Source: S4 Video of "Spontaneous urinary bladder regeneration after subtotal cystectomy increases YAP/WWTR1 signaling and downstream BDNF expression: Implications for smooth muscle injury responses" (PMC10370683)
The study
The authors study how the bladder responds to subtotal cystectomy (surgical removal of most of the bladder), compared with a simple incision and with outlet obstruction in rats. They also use scratch wounds in cultured human bladder smooth muscle cells, and mouse bladders kept alive outside the body.

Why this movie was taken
It belongs to the live imaging of whole bladder tissue. A bladder from a 12-week-old mouse was taken into culture medium, 50–75% of it was cut away, and the rest was closed with a running suture. It was then soaked for 30 minutes in CFSE, a green fluorescent dye that labels all cells in general, not only smooth muscle. A region was filmed by time-lapse on a spinning disk confocal microscope; such regions were tracked overnight. Single green panel, 21 frames; frame interval not given and no clock printed. Scale bar 44 µm. The paper does not say which layer of the wall is seen or where the suture lies.

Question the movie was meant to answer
Do the cells or tissue of a bladder cut and sutured outside the body move during culture, and if so, how and where?

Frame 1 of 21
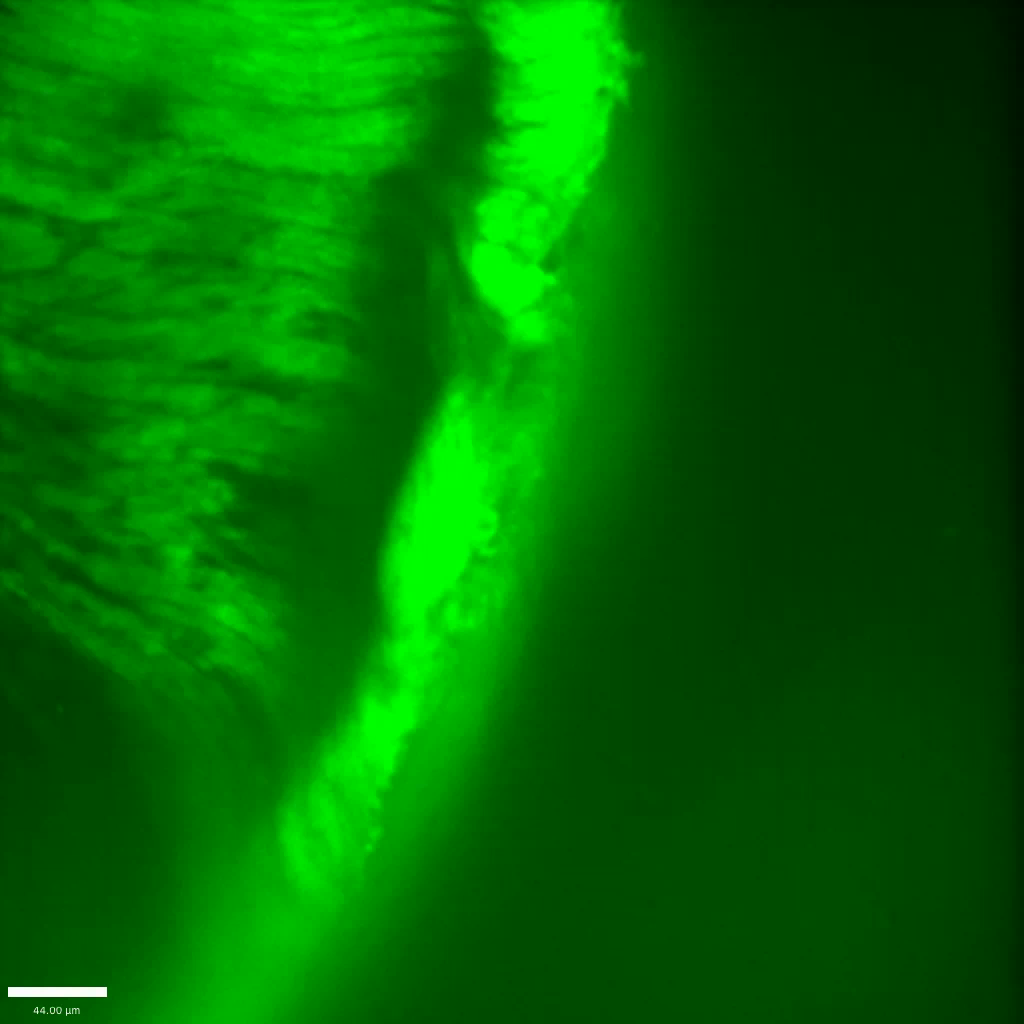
The bladder wall is a layered, stretchable organ: urothelium faces the urine, a collagen-rich lamina propria lies beneath it, and interlacing bundles of detrusor smooth muscle contract to empty it, with a thin serosa outside. Subtotal cystectomy removes much of that wall, and the suture puts the remainder under new tension. Outside the body there is no blood flow, recruited immune cells or filling, so any movement here must come from the tissue itself: crawling cells, muscle contraction or tone, or passive recoil and settling.

CFSE enters cells, is cleaved by their esterases and binds their proteins, so it reports loaded cells without naming their type. At the start, the wall holds two labelled compartments. Long, roughly parallel strands, probably detrusor bundles, fan toward the tissue margin and end raggedly. Beyond a weakly labelled gap, about 25 µm wide at its narrowest and some 60–75 µm at its widest, perhaps loose connective tissue or a cleft, a much brighter strip lines the margin. It may be surface epithelium, serosa or cut edge, and its brightness could simply reflect better dye access. The strip is already uneven, with rounded cell-like bodies at a thinned stretch and a tapering lower end that blurs out of focus. One frame cannot show movement; these landmarks are the baseline.

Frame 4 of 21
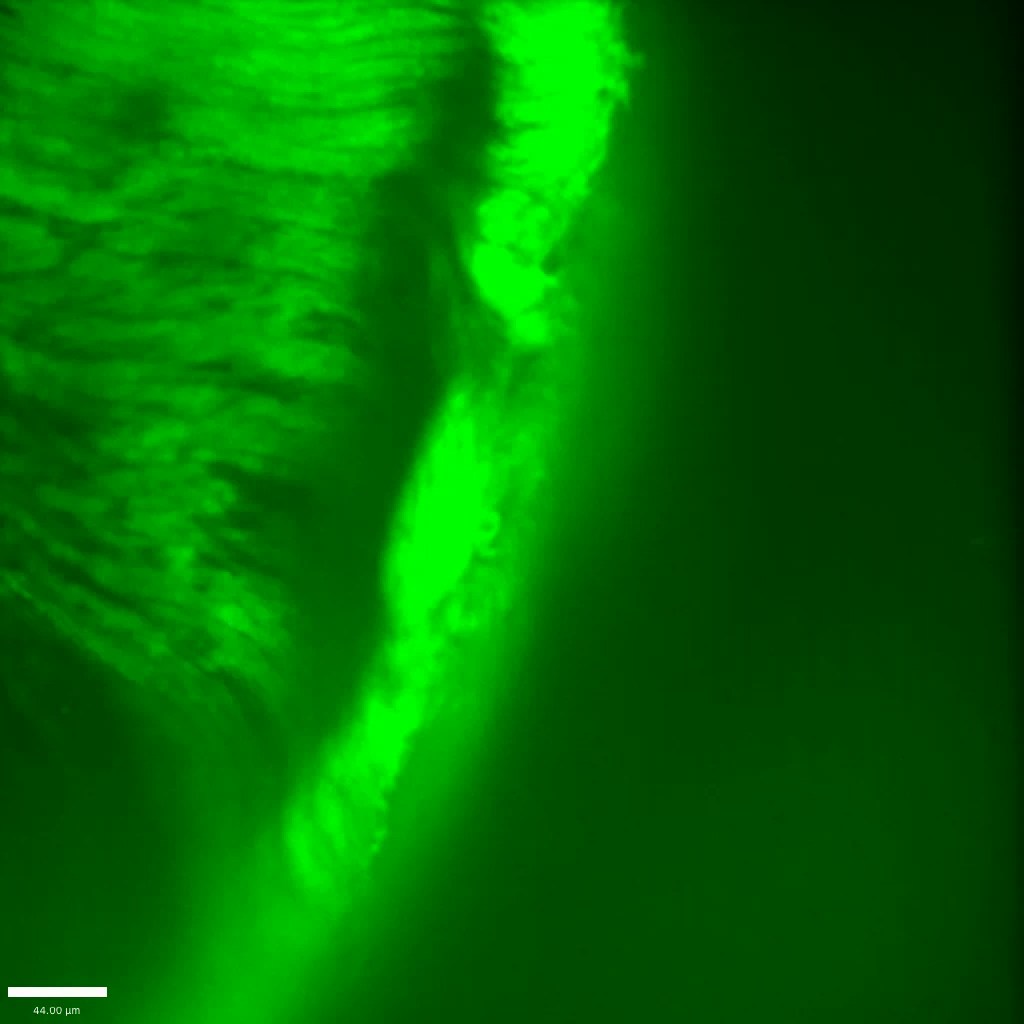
The remaining wall is beginning to shift as a connected tissue, with no sign yet of cells crawling separately. The lower end of the bright strip moves about 2–2.5 µm outward, with no clear downward component, while its upper end moves less than 1 µm and the middle about 1 µm. The nearest strand ends, probably detrusor, drift 1–2 µm the same way, so the weakly labelled gap neither closes nor clearly widens. The rounded bodies at the thinned stretch keep their neighbours, and no cells bridge the gap.

This graded displacement fits a gentle bending of the wall. Elastic recoil after cutting, redistribution of suture tension or settling in culture could produce it, as could a slow change in detrusor tone. The strands show no obvious shortening that would favour contraction. The strip's lower streaks look somewhat crisper, but a slight tilt through the focal plane could explain that without any change in the cells.

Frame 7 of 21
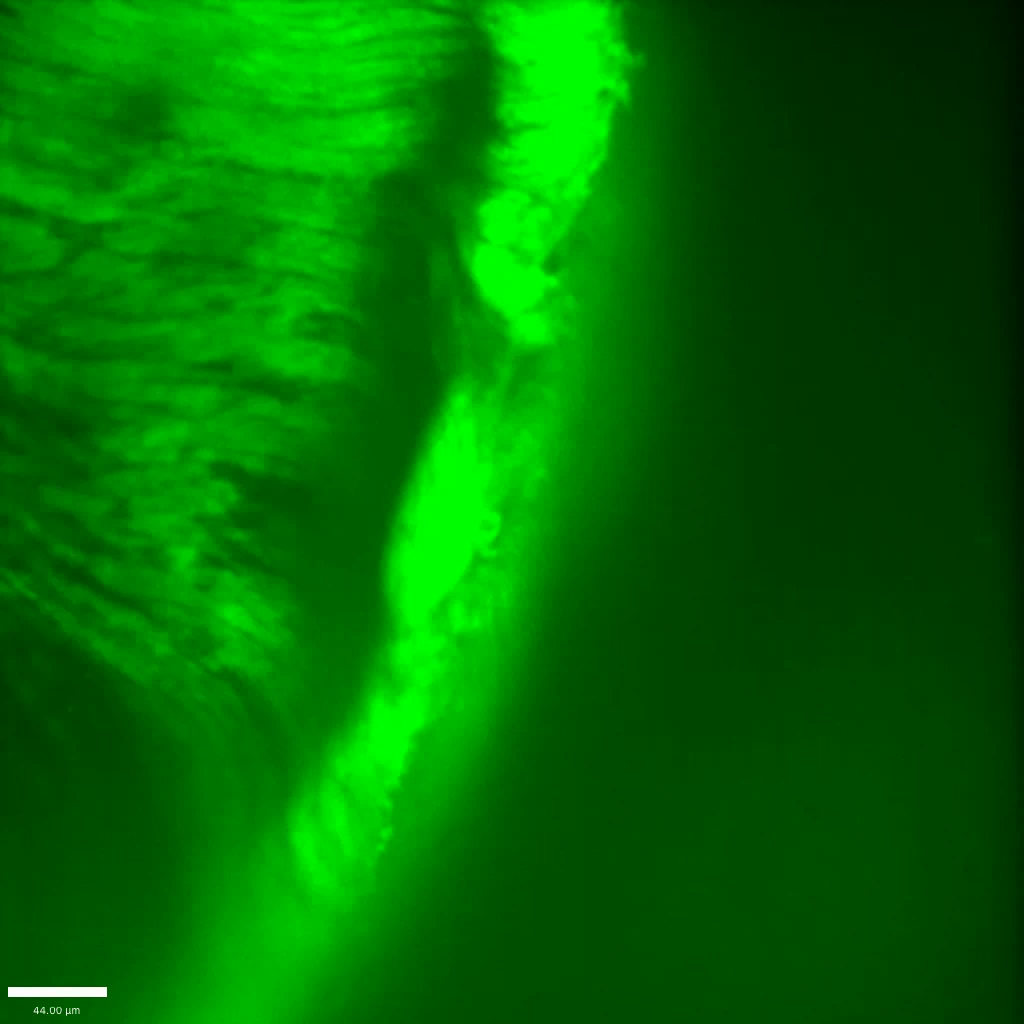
The remaining wall keeps moving as one connected sheet, but only slightly. The lower end of the bright strip creeps about another 2–3 µm outward in small steps in the same direction, again without clear downward movement. The upper end and the ring-shaped body on the outer side of the strip's middle hold almost still. The nearest lower strand ends shift about 1.5 µm the same way, so the weakly labelled gap stays open and no labelled cell crosses it.

A slow, one-way drift with no back-and-forth is more like creep of a collagen-rich wall relaxing after surgery and suturing than like rhythmic detrusor contraction, although sparse sampling could miss brief contractions and slow tone remains possible. Local shortening and lengthening of the wall has been recorded in isolated bladders, including the mouse [PMC6335571]. Crawling cells would be expected to change neighbours or extend processes, and none visibly do so.

The lower strands and a row of tiny beads on the strip's outer edge look sharper. The beads could be blebs or debris from damaged cells, but a small focal shift probably explains their clarity.

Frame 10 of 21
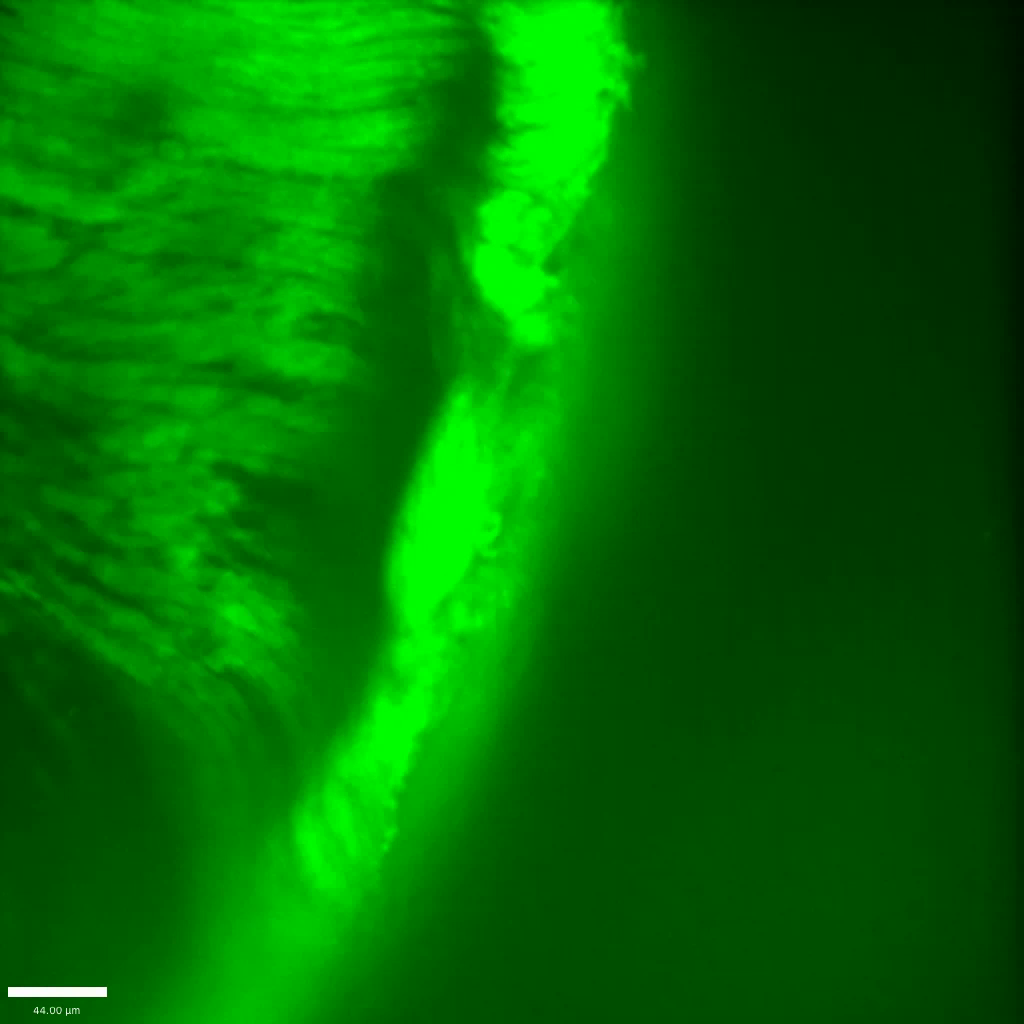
The remaining wall is still creeping as one piece, and the movement is small and perhaps slowing. The lower end of the bright strip moves only about 1–3 µm further outward, and its upper end and the ring-shaped body stay in place. The nearest lower strand ends, probably detrusor, shift slightly the same way, so the weakly labelled gap stays open and uncrossed.

A diminishing drift would suit viscoelastic relaxation, in which collagen and cell contacts gradually give way under the tension left by cutting and suturing. The decline is close to measurement error, though, and a slow loss of muscle tone would look similar.

The beads along the strip's lower outer edge travel with it, so they are probably attached blebs or surface cells rather than free debris. The rounded bodies keep their arrangement and their dye, with no obvious widespread leakage, but retained dye alone does not prove that these cells are healthy or motile.

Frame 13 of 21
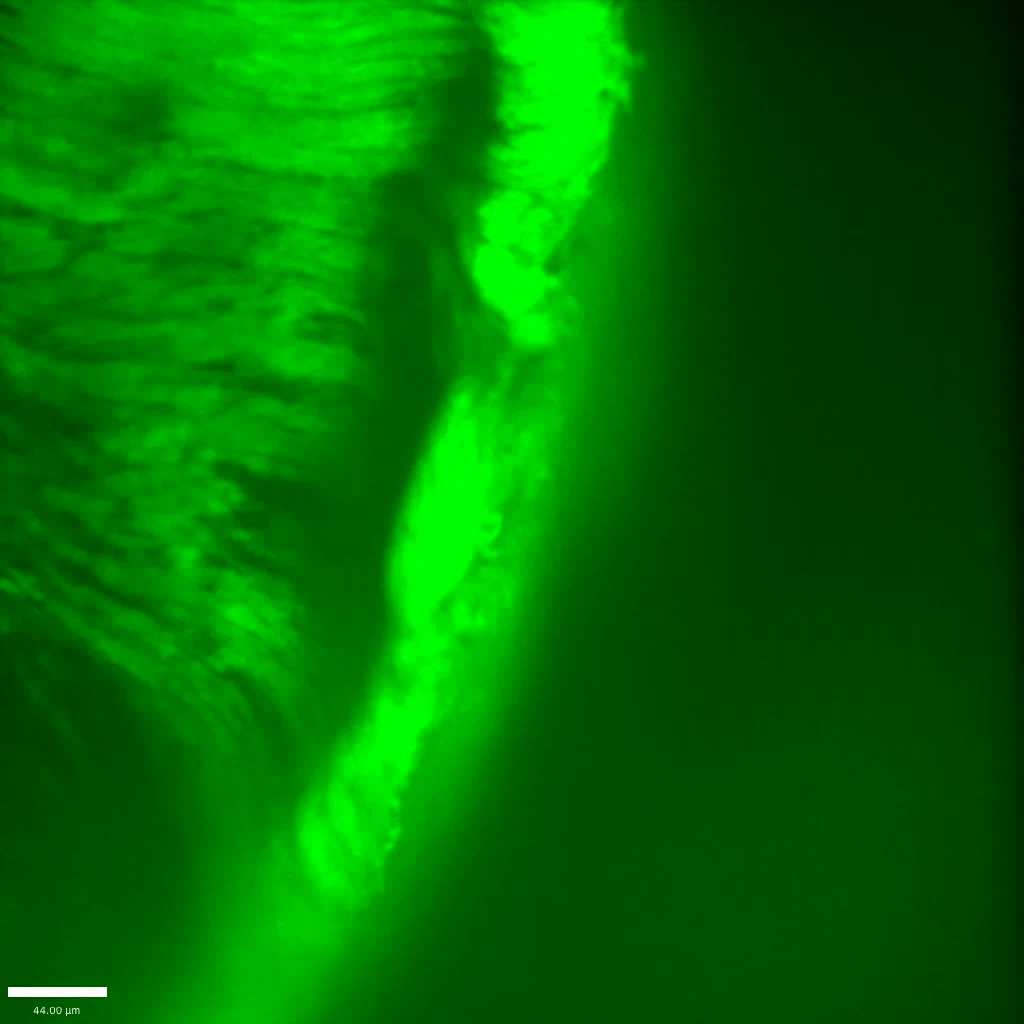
The lower part of the wall keeps giving way slowly. The lower end of the bright strip shifts roughly another 1.5–2 µm outward, carrying its attached surface beads, while the upper end and the ring-shaped body move less than half a micrometre. This is close to the previous interval's pace, so the movement is slower than at the start but is not dying away. The lower strand ends, probably detrusor, keep their form and travel about 1 µm the same way, so muscle and margin are still being carried together. The weakly labelled gap remains open with no labelled cell crossing it.

Continued drift of the lower tissue around a steady upper part still suits a tethered wall settling or relaxing under altered tension, and a slow change in muscle tone remains possible. The strip's tip is now distinct a few micrometres farther down. With its internal streaks and neighbours unchanged, this is better explained by the wall tilting into the focal plane than by cells advancing, so it is not evidence of regrowth.

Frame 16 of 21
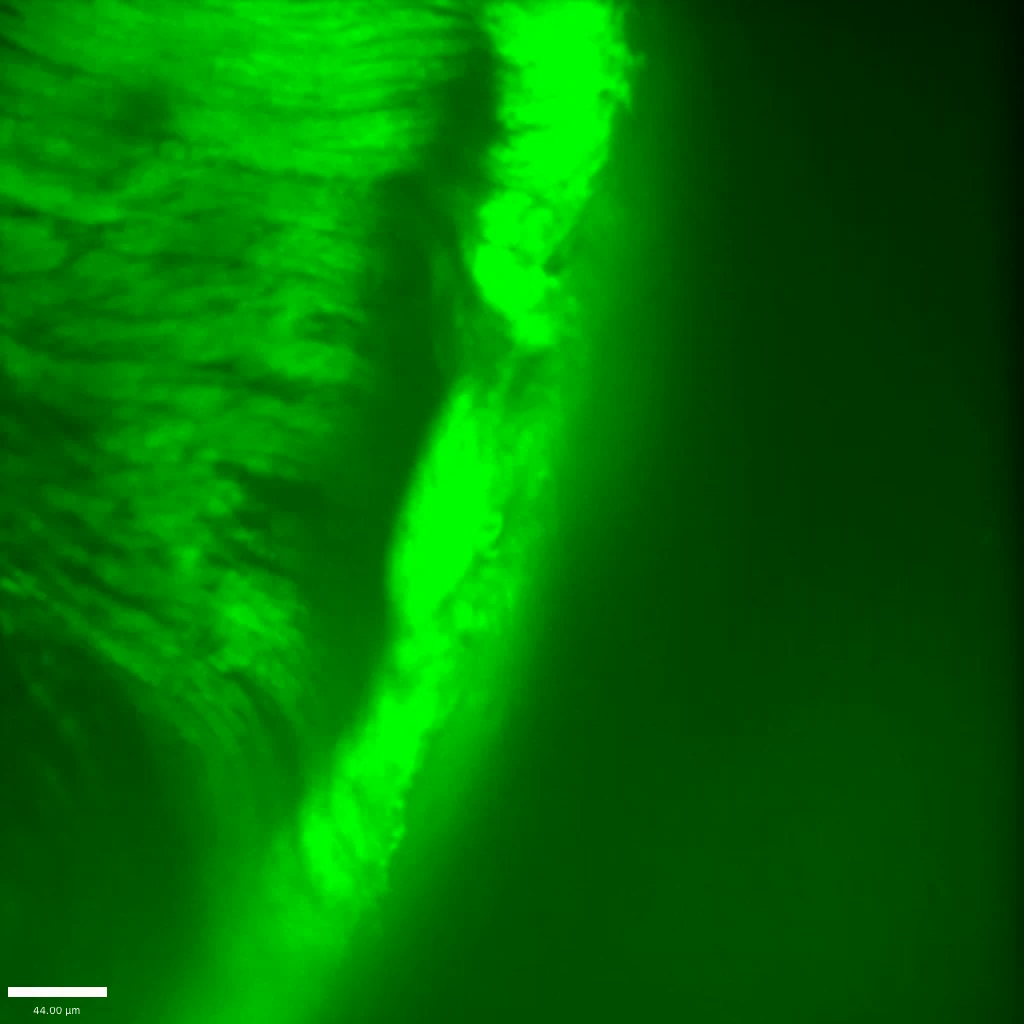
The lower wall is still yielding slowly as connected tissue. The lower end of the bright strip moves only about 2 µm farther outward, its streaks and attached beads travelling together, while the upper end and the ring-shaped body hold position. This small, one-way drift still fits a tethered wall relaxing or settling under altered tension, and slow loss of muscle tone would look much the same. No labelled cell visibly leaves its neighbours or crosses the gap.

The lowest strands, probably detrusor, also shift about 1 µm outward and now show more of their curved course toward the strip. Because the strip's tip and its streaks sharpen too, the wall is probably tilting further into the focal plane rather than strands growing. Their curve and shared drift suggest that muscle and margin may be mechanically linked through the weakly labelled tissue, but one optical plane cannot establish that.

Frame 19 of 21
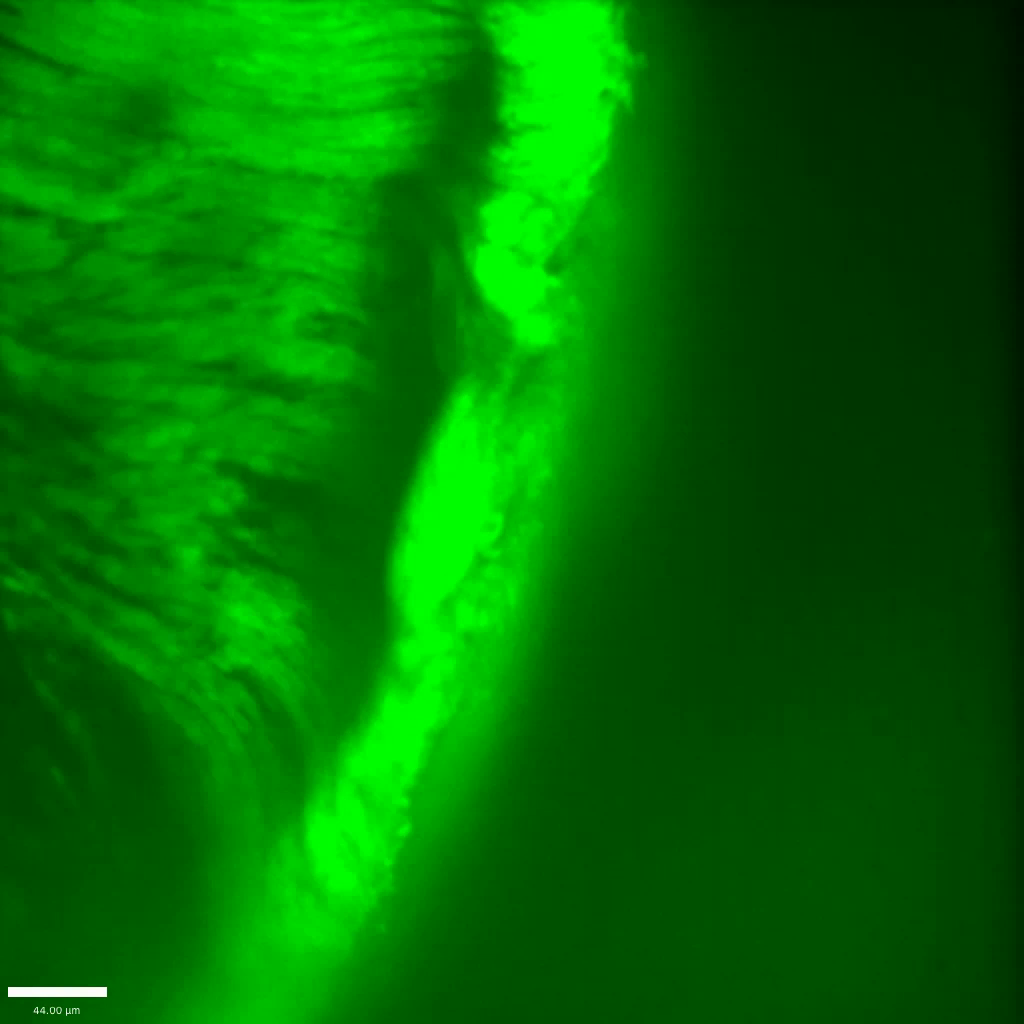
The lower wall is still yielding slowly as one piece, with no sign of reaching a resting position. The lower end of the bright strip moves roughly another 2 µm outward in small same-direction steps, carrying its streaks and attached beads, while the upper strip and ring-shaped body move half a micrometre or less. Such persistent, graded movement still fits creep of a tethered wall or gradual loss of muscle tone; the movie cannot separate them.

The lowest strands, probably detrusor, move about 1–1.5 µm with it, and no labelled cell crosses the gap. Faint texture now appears beyond the strip's previous tip, and deeper strands on the far side of the bundle sharpen too. Because separate tissues gain detail together, the wall is probably still tilting through the focal plane, rather than cells advancing along the margin. Slow crawling beneath this drift, or outside this plane, cannot be excluded.

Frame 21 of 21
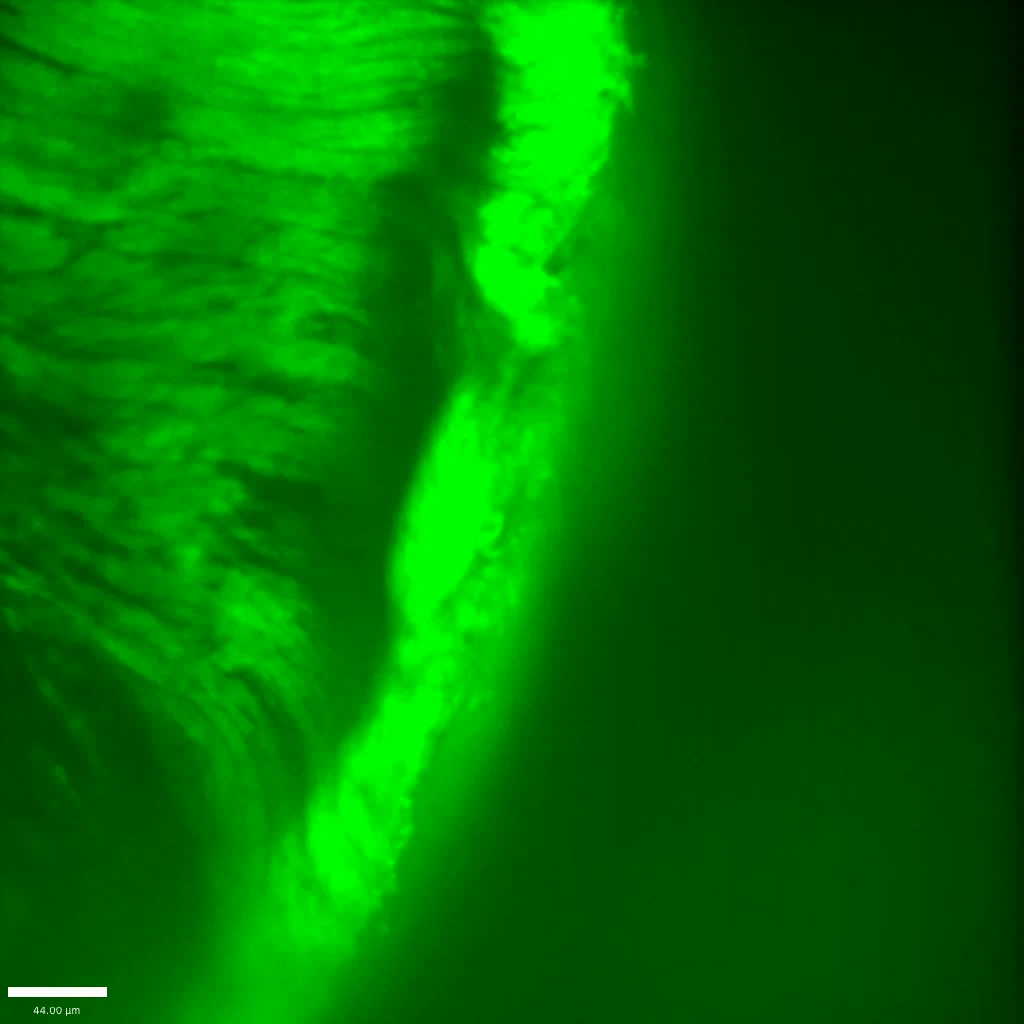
The lower wall is still yielding at the end of the movie, so the tissue has not reached a resting position. Over this shorter interval the lower end of the bright strip moves only about 1 µm farther outward, in line with its earlier pace, and its streaks and attached beads travel together. The upper strip and ring-shaped body remain fixed, and the nearest strand ends, probably detrusor, shift about half a micrometre. The texture beyond the strip's earlier tip becomes slightly clearer, as expected if tilting continues.

From the start, the strip's lower end has moved roughly 13–14 µm outward and the lower strands about 7–10 µm the same way. Muscle and margin were therefore carried together: where they face each other across the gap, the strand ends moved 2–3 µm more than the strip, so the gap narrowed slightly. The cut, sutured bladder does move in culture, mainly as connected tissue bending about a steadier upper part. Passive creep or settling is probably the simplest cause, with changing muscle tone as an alternative. No labelled cell visibly crosses the gap or changes neighbours, so this plane alone does not show migration or regrowth.

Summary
The bladder wall couples urothelium, collagen-rich connective tissue and detrusor muscle, so cutting and suturing it redistributes tension across connected tissue. CFSE labels cells of any type, so layer identities here are inferred: strands that are probably detrusor, and a bright margin beyond a weakly labelled gap. From frames 1 to 21, the margin's lower end moved outward about 13–14 µm, while its upper end moved only 1–2 µm. The lower strands shifted outward too, by about 7–10 µm, so muscle and margin travelled together. The drift was somewhat quicker before frame 7, about 0.8 µm per frame at the margin's lower end, then about 0.6 µm per frame and one-way to the end. The gap persisted and narrowed slightly, by about 2–3 µm, where strand ends and margin face each other. Lower strands and marginal tissue gradually became distinct, most clearly from frame 13, probably because the wall tilted through focus. Passive relaxation or settling fits best, though changing muscle tone remains possible. Elapsed time is unknown because no frame interval is given.

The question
The movie answers this partly. The tissue clearly moves: frames 1, 7, 13 and 21 show the lower margin and nearby lower strands shifting outward together, while the upper tissue stays nearly still, which argues against a drift of the whole field. Some of the apparent shift could still come from a slanted wall sliding through the focal plane. Migration of individual cells is not shown. No labelled cell visibly crosses the gap or leaves its neighbours, and detail gained in frames 13–21 is better explained by a focal change than by advancing cells. Slow crawling hidden by the drift, or outside this plane, cannot be excluded. Without an uncut control, a known suture position or a frame interval, the movie cannot attribute movement to surgery, give its speed in real time or demonstrate regrowth.

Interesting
1. The wall moves in a graded way, steady above and mobile below. A tether or stiffness difference could act as a hinge. I am confident of the gradient but not of its cause. Volumetric tracking with the suture mapped, in uncut, fixed and myosin-inhibited or calcium-free bladders, would separate settling from active force.

2. The lower strands curve toward the margin and shift with it, without shortening clearly along their length, suggesting that muscle and margin are coupled through the weakly labelled tissue. Confidence is high for shared movement and low for a direct link, because focus changes reveal more strands. Collagen second-harmonic imaging with smooth-muscle actin staining, then local laser cutting of the gap, would test it.

3. Small beads along the outer margin travel with it, about 14 µm in all, so they are probably attached. They could be blebs from injured cells, surface cells or adherent debris; confidence in any one is low. Membrane and viability dyes, caspase staining and gentle washing would distinguish them.

